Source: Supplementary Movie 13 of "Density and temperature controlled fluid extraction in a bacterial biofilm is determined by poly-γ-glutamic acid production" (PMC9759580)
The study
The authors place a 3 µl drop of bacteria on biofilm-promoting MSgg agar, let it dry, and film the first hours of colony growth on a temperature-controlled inverted microscope. They compare the wild-type isolate NCIB 3610 with strains lacking single matrix components or other products.

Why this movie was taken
It is a short, fast close-up of a colony of the epsA-O deletion strain, which cannot make the biofilm's extracellular polysaccharide. It is one of a set of matrix mutants compared with wild type, in experiments run at 38 °C. Brightfield, imaged from below through the agar; no fluorescent marker, so grey levels show only the texture of the bacterial layer. Single panel. The printed clock runs from 0.0 to 9.9 s over 100 frames, 0.1 s apart. Scale bar 100 µm. The time after deposition is not stated for this movie, and the paler strip at the right is not labelled.

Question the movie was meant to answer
Over about ten seconds, is there any movement within a colony lacking this polysaccharide, and if so, what form does it take and where?

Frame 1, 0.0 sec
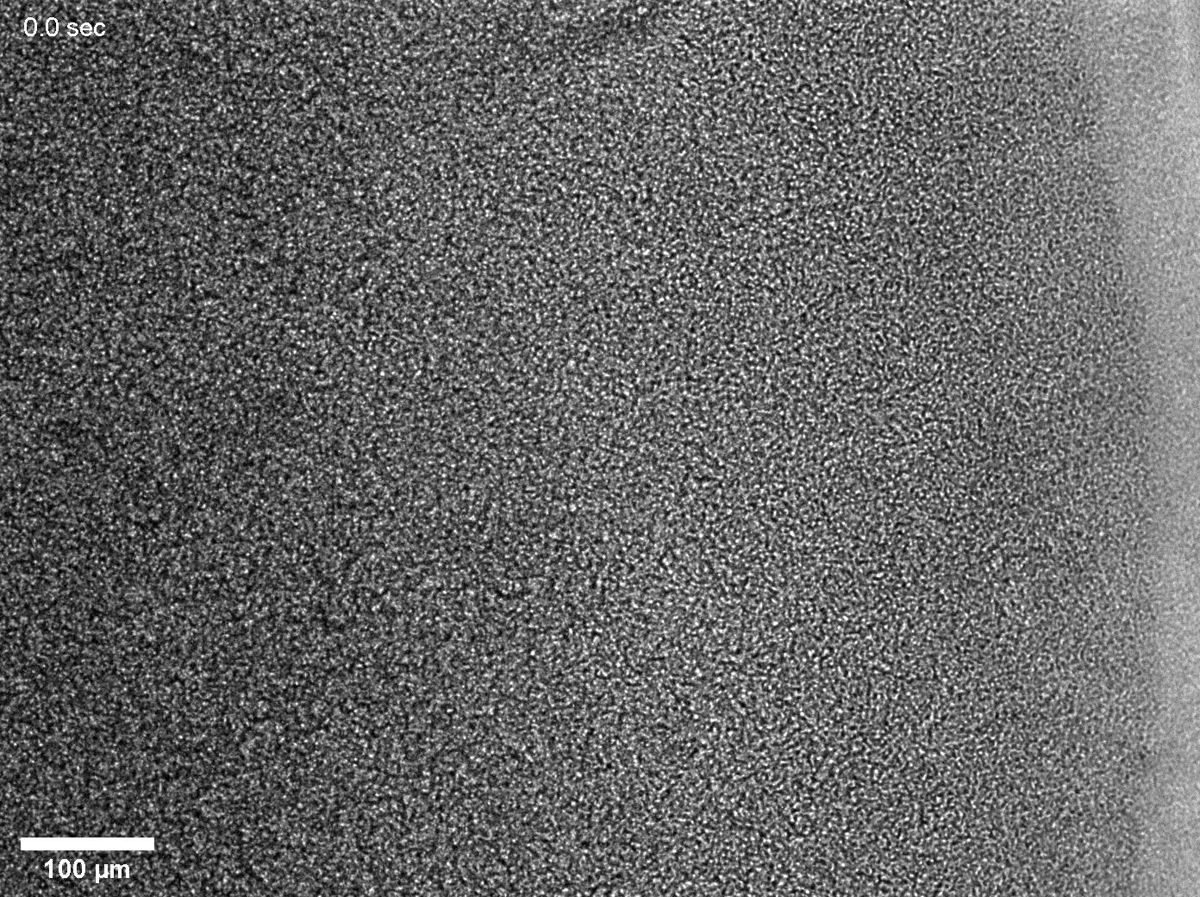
The system is a young *Bacillus subtilis* colony: a crowded layer of rods fed by nutrients and water from the agar below. In wild type, some cells swim with flagella while others switch to making matrix, in which the epsA-O exopolysaccharide, TasA fibres and the BslA surface coat bind the population together. The polysaccharide also draws in water osmotically, helping the colony swell and spread. From other work, the same operon encodes EpsE, a clutch that disengages the flagellar motor, so deleting all of epsA-O could both loosen the material between cells and leave more of them able to swim. The movie tests whether this layer is mobile over seconds, far too short for growth to rearrange it.

At the start, the mutant has already formed a continuous, dense population, seen as unbroken granular texture without wrinkles or obvious channels. The grains are a few micrometres across and probably reflect overlapping cells or small groups rather than resolved rods. The interior away from the pale strip is somewhat darker, perhaps because the layer is thicker there; the texture fades into that strip, which is probably the colony margin or agar beyond it. One frame cannot distinguish swimming cells from a jammed layer.

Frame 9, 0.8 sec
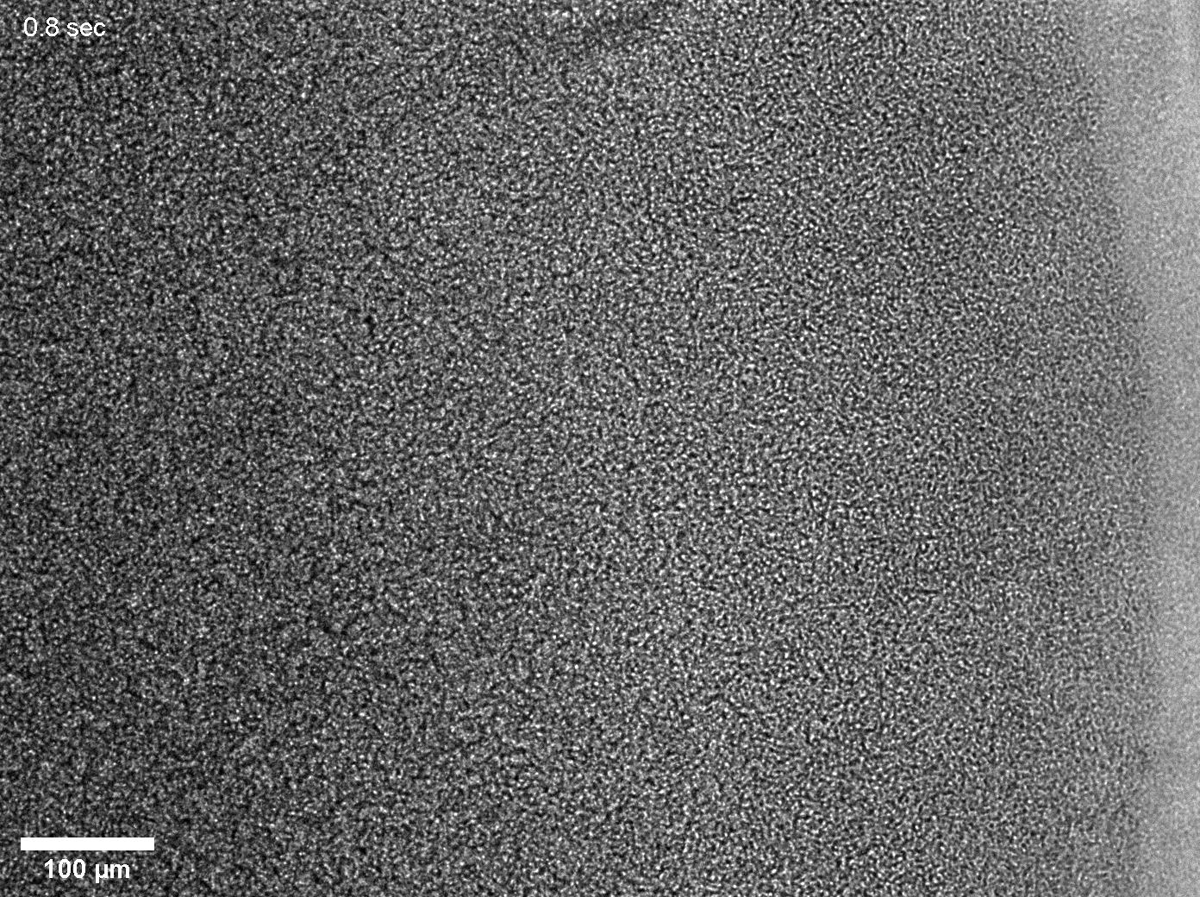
The mutant's cells are swimming collectively: between 0.0 and 0.8 s, groups of grains travel together as short streams and whirls in the layer within about 300–400 µm of the margin. There the grains move at typically 5–6 µm/s, and one stream heading for the edge, about 50 µm short of it, reaches about 13 µm/s. It runs between two whirls turning in opposite senses. Each whirl is roughly 30–40 µm across, so it spans many rods.

Flagellar swimming is the probable driver. In dense *B. subtilis*, rods that push on their neighbours and on shared fluid generate recurring vortices and jets (PMC6203773). Thermal motion could jiggle single rods but could not carry whole groups in a common direction. Camera noise is too weak to matter, since agar beyond the margin barely flickers.

The deep interior is calmer: its grains shift at only about 2 µm/s and its dark clusters keep their shape for about half a second. The colony boundary and broad shading stay put, so neither the stage nor the whole layer is drifting.

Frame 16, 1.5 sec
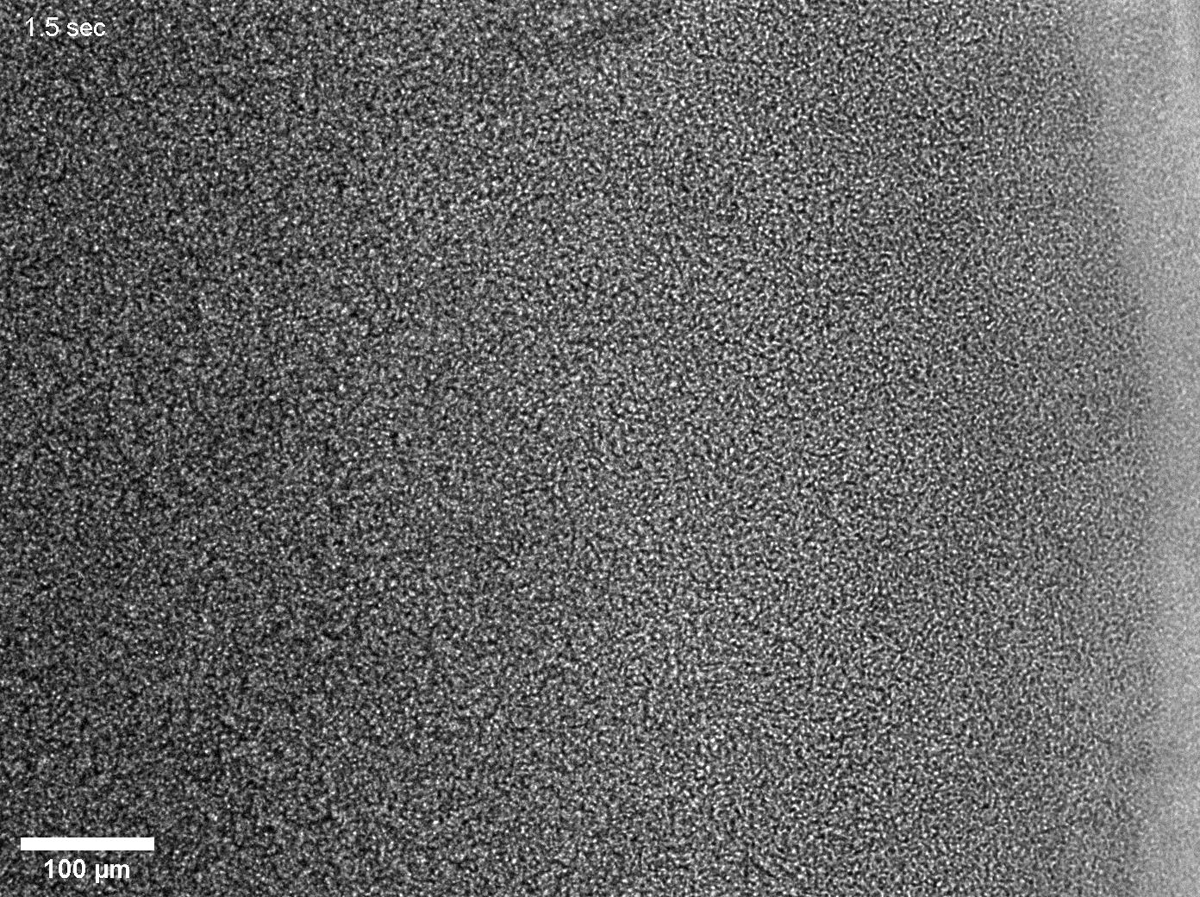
The mutant colony keeps stirring itself, and the liveliest cells are those nearer the margin. Within about 250 µm of the edge the grain pattern decays in roughly 0.2 s; deep in the interior it lasts about 0.5 s, which is why dark clusters and a short bright streak there hold their places for a few tenths of a second before losing shape. From 0.8 to 1.5 s the fastest stream, about 15 µm/s, lies some 165 µm from the edge and runs inward, with a whirl beside it.

The gradient could mean that cells near the edge have more oxygen, that more of them are swimmers, or that fewer neighbours obstruct them. The darker interior is probably thicker, and superimposed cells moving in opposing directions would also make it look slower, so part of the difference may be optical.

The boundary and an oblique dark feature at the colony's upper edge of view remain fixed, and inward and outward streams cancel, so the layer does not slide as a sheet. Loss of polysaccharide or of EpsE could each permit this motion, and this movie cannot separate them.

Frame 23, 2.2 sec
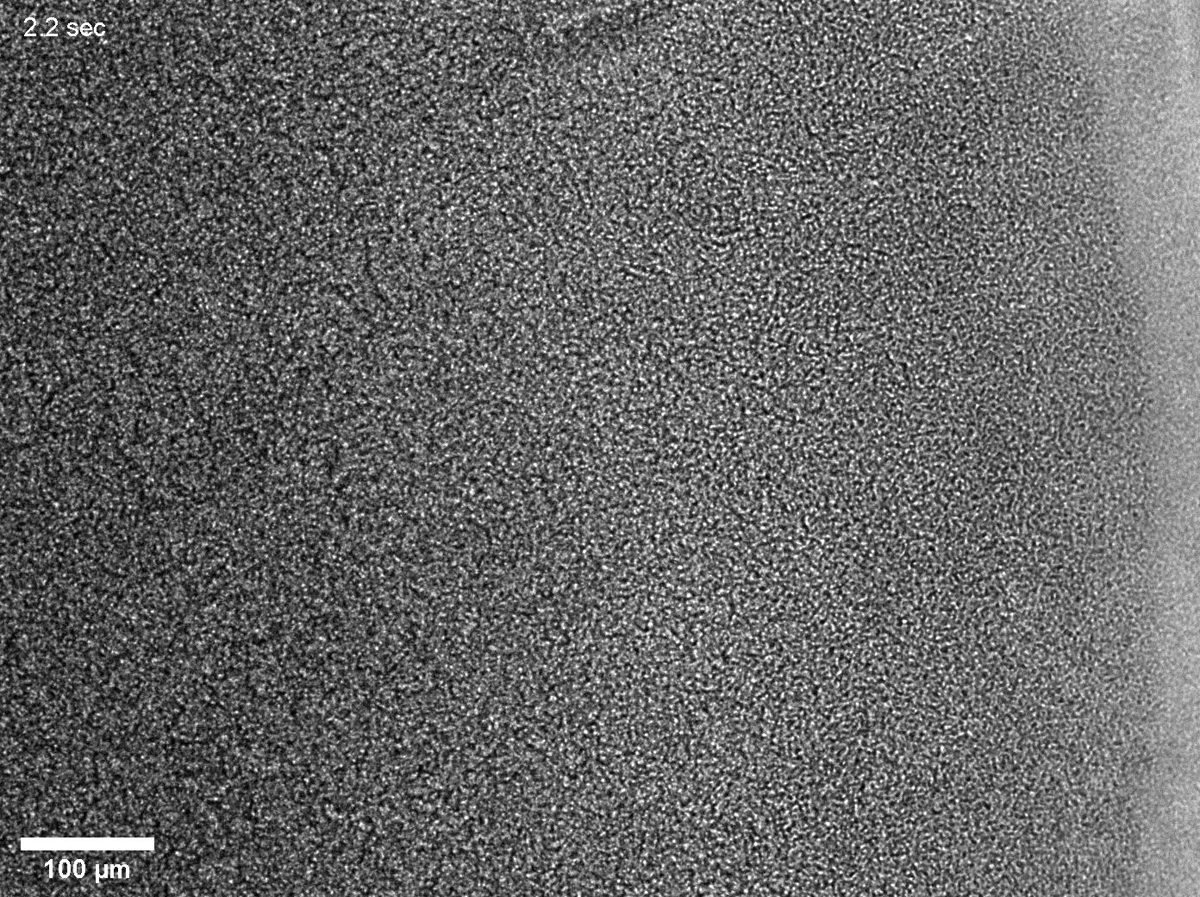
The mutant's cells sustain ordered flow in the band behind the margin. From 1.5 to 2.2 s a whirl about 110 µm from the edge turns at roughly 9 µm/s around its rim, and the outward stream seen earlier near the edge still runs at about 13 µm/s between its two opposed whirls. Cells carried in such a stream stay within the colony, because the boundary ahead of them does not move; they are probably turned aside into the flanking whirls.

In other dense *B. subtilis* populations, rods align with neighbours and push fluid together, producing vortices and jets much larger than a cell (PMC6203773). The pattern here has the same form, with neighbouring whirls often turning in opposite senses, as expected when a stream separates them.

In the slower interior a few thin, curved dark lines, roughly 20–40 µm long, stay visible for a few tenths of a second. They may be chains of unseparated cells, but the interior texture lasts that long anyway and chance alignment of grains can produce lines nearly as strong, so they are weak evidence of order.

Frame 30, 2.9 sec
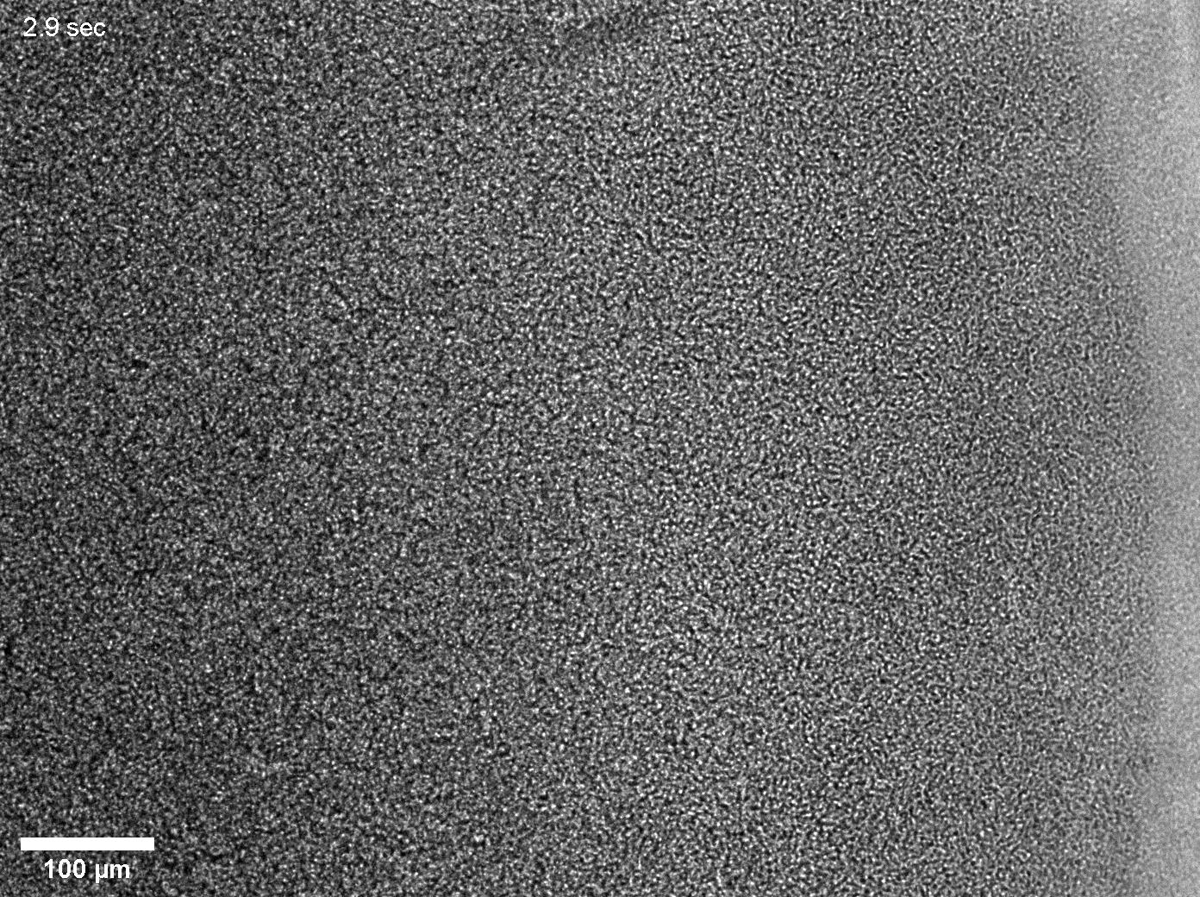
The mutant's cells keep moving collectively, most strongly in the band between roughly 50 and 250 µm from the margin, where grains typically travel 5–6 µm/s and lose their pattern within about 0.2 s. Groups of them move together rather than each grain wandering alone. The stream running toward the edge, about 50 µm from it, still reaches about 13 µm/s between its opposed whirls at 2.9 s, so individual features can outlive the grains that pass through them. Other whirls lie about 130–150 µm from the edge.

That persistence fits a flow set by many swimmers at once: a single rod contributes only briefly, but its neighbours keep the stream going. Motion reaches the margin itself, becoming slower in the last 30 µm or so, perhaps because cells there are pinned or because the fluid film thins toward the edge.

The thin curved lines in the interior are no longer distinct, so they were not lasting stationary chains visible throughout. The margin and oblique feature remain fixed, and streams in different directions cancel, so the cells stir the layer without carrying the colony outward.

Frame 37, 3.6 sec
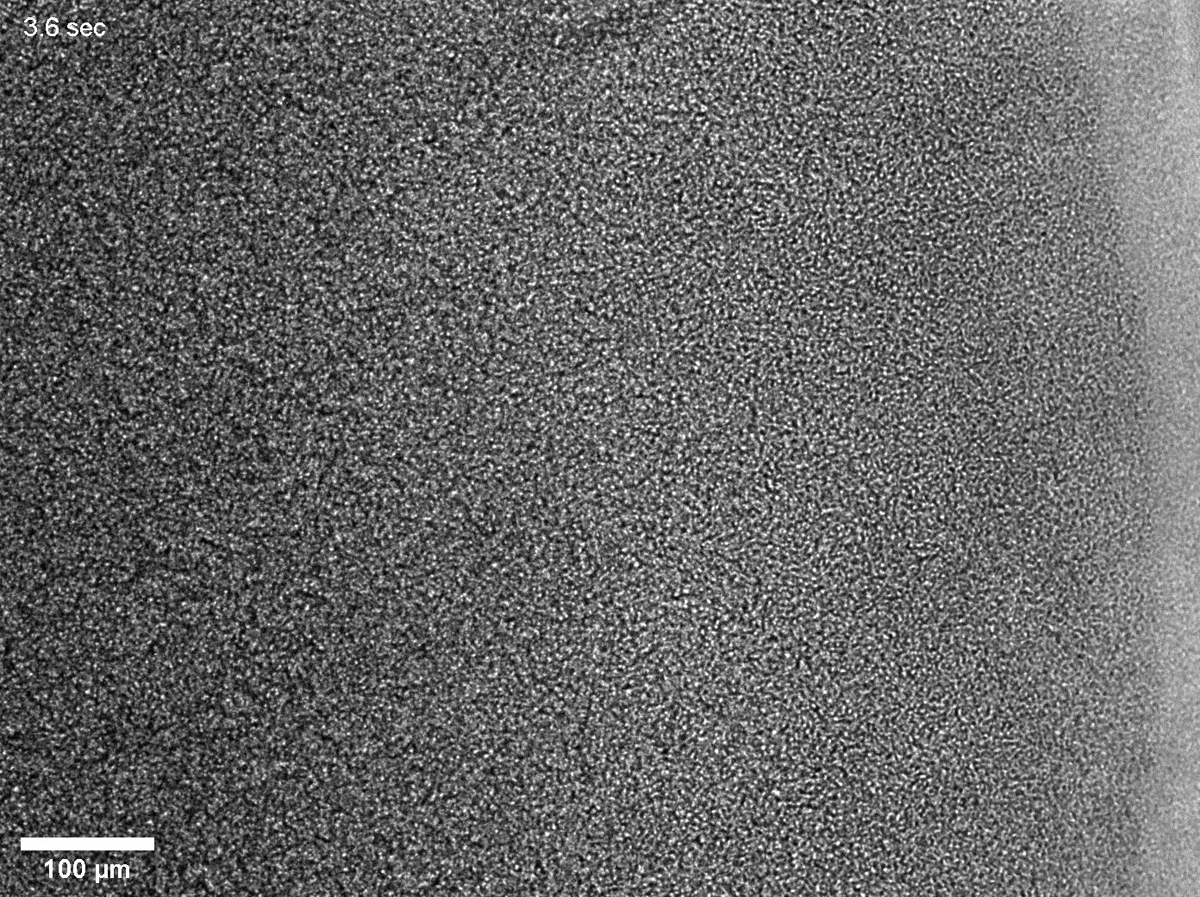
The mutant's cells keep streaming and whirling at much the same pace, so this is a sustained state rather than a disturbance settling after filming began. From 2.9 to 3.6 s a stream of about 14 µm/s runs parallel to the margin some 170 µm inside it, and a whirl about 45 µm from the edge turns at roughly 8 µm/s. Individual grains still lose their pattern within about 0.2 s in this band, but the groups they belong to keep a direction for longer, and vortices typically persist for around half a second to a second.

If flagella drive this, the cells must keep spending energy. The swimming motor turns as protons enter through MotA/MotB (PMC3000366), and respiration helps maintain that proton supply. The absence of slowing suggests that the swimmers' supply of nutrients and oxygen still suffices, at least near the edge.

The margin stays put. The oblique feature also keeps its place and, on average, its contrast, so its flicker probably comes from cells moving over it.

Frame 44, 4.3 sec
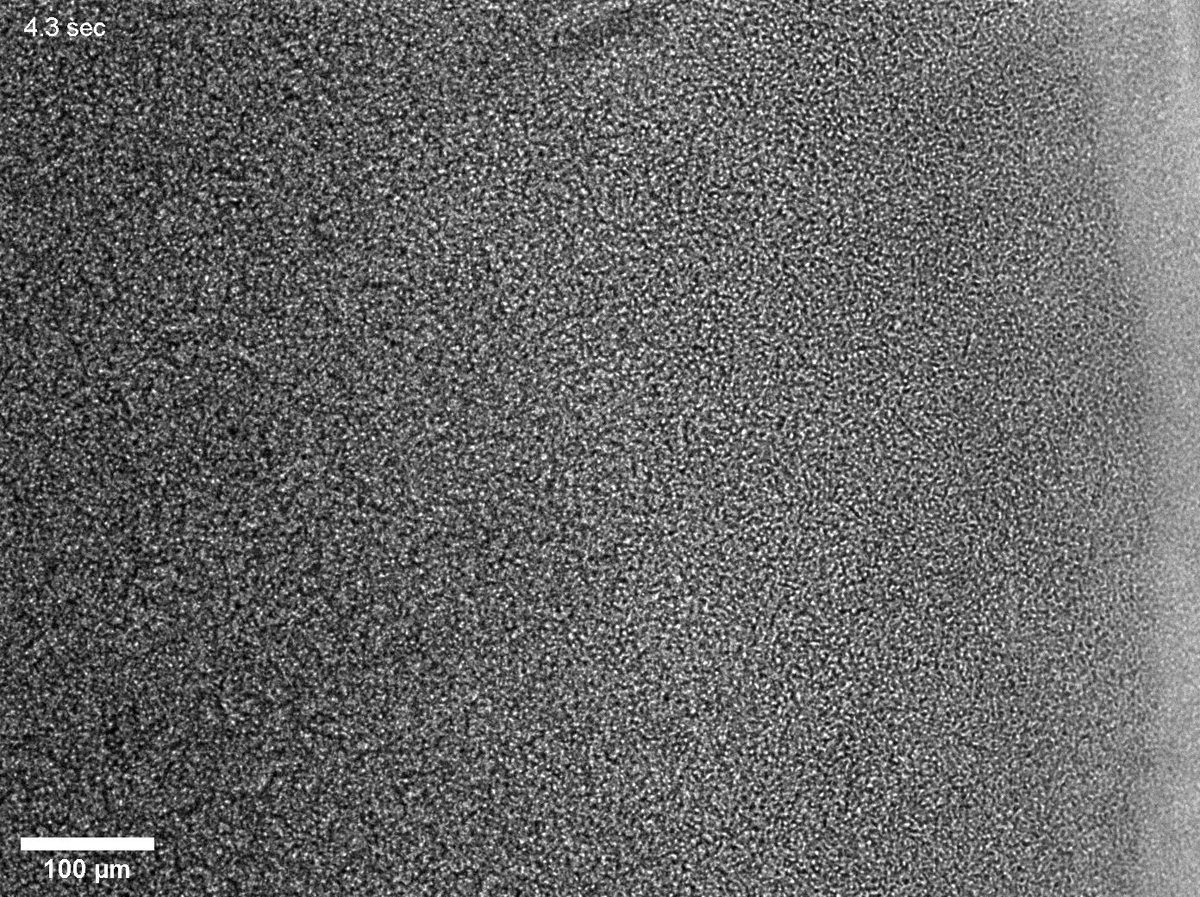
The mutant's cells swim as opposing groups: from 3.6 to 4.3 s two whirls turning in opposite senses sit about 35 µm apart, some 130–160 µm from the margin, and a stream of about 14 µm/s runs between them. Their rims turn at roughly 8–9 µm/s. Such a pair is what a short jet produces when rods push together, because fluid dragged along its centre must return along both sides.

The strain still has the genes for TasA fibres and BslA. If it is making them here, they do not stop cells in this band from flowing past one another.

The deep interior remains slow. A compact dark spot several micrometres across stays in place there from about 4.0 to 4.3 s, but texture in that region commonly lasts half a second, so the spot need not be a special clump. Brightfield superimposes cells at different depths, and opposing movements may hide some flow in this thicker part. The margin and oblique feature stay put.

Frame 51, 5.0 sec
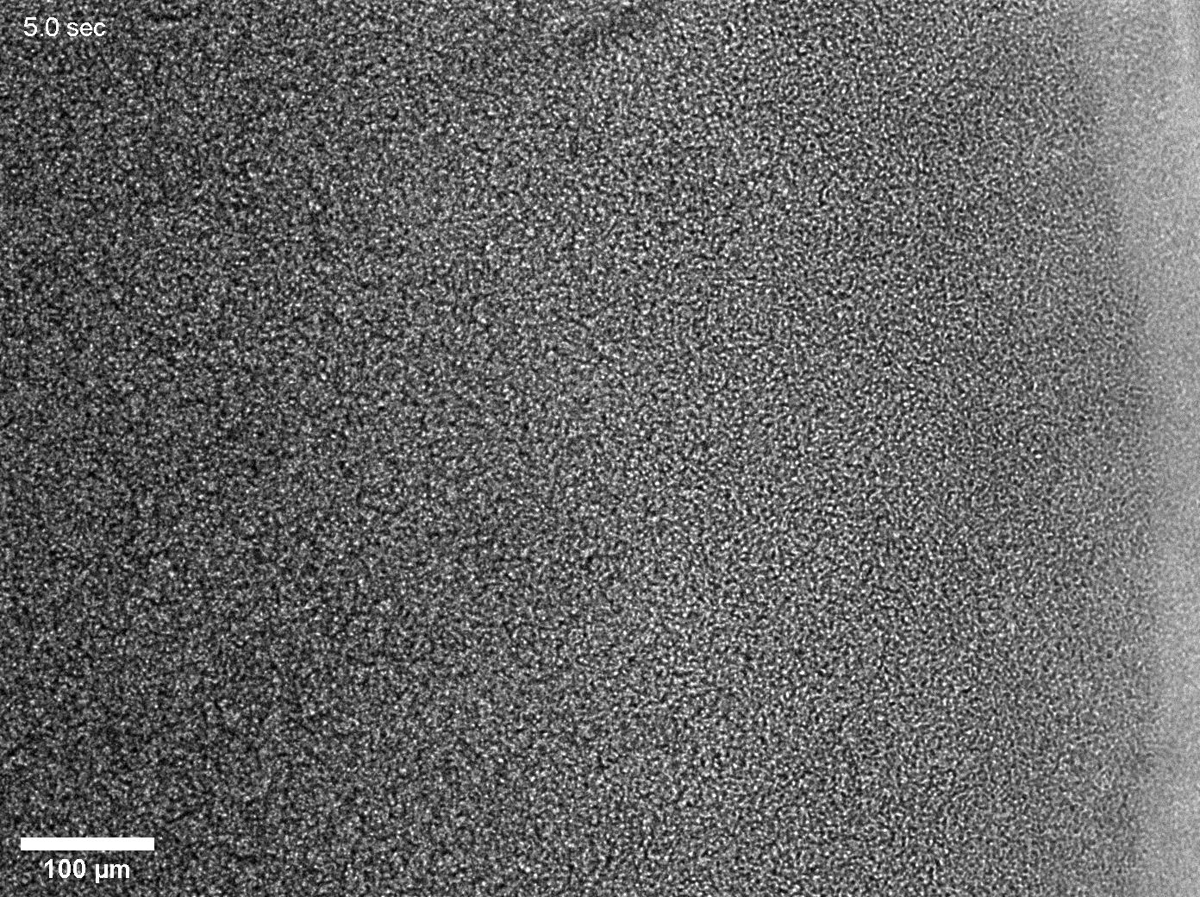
The mutant's cells are still flowing in streams and whirls halfway through the movie, with no slowing. The stream about 150 µm from the margin, between opposed whirls at 4.3 s, remains there to 5.0 s at about 14 µm/s. A stream that lasts more than a second while its grains are renewed several times is a property of the group, not of particular cells.

In other work, fluid in a *B. subtilis* swarm colony averaged 6.7 µm/s and formed microscale vortices (PMC4613199), similar to the typical 5–6 µm/s of grains in this band. That supports swimming as the driver here, although this movie has no non-flagellated comparison.

In the deep interior a faint bright streak roughly 20 µm long keeps its place from 4.3 to 4.6 s and fades by about 5.0 s. Because it comes and goes, a permanent mark on the agar is unlikely; it could be a briefly visible chain of cells or chance overlap in slow-moving material. The margin does not advance, so outward transport is not measurable.

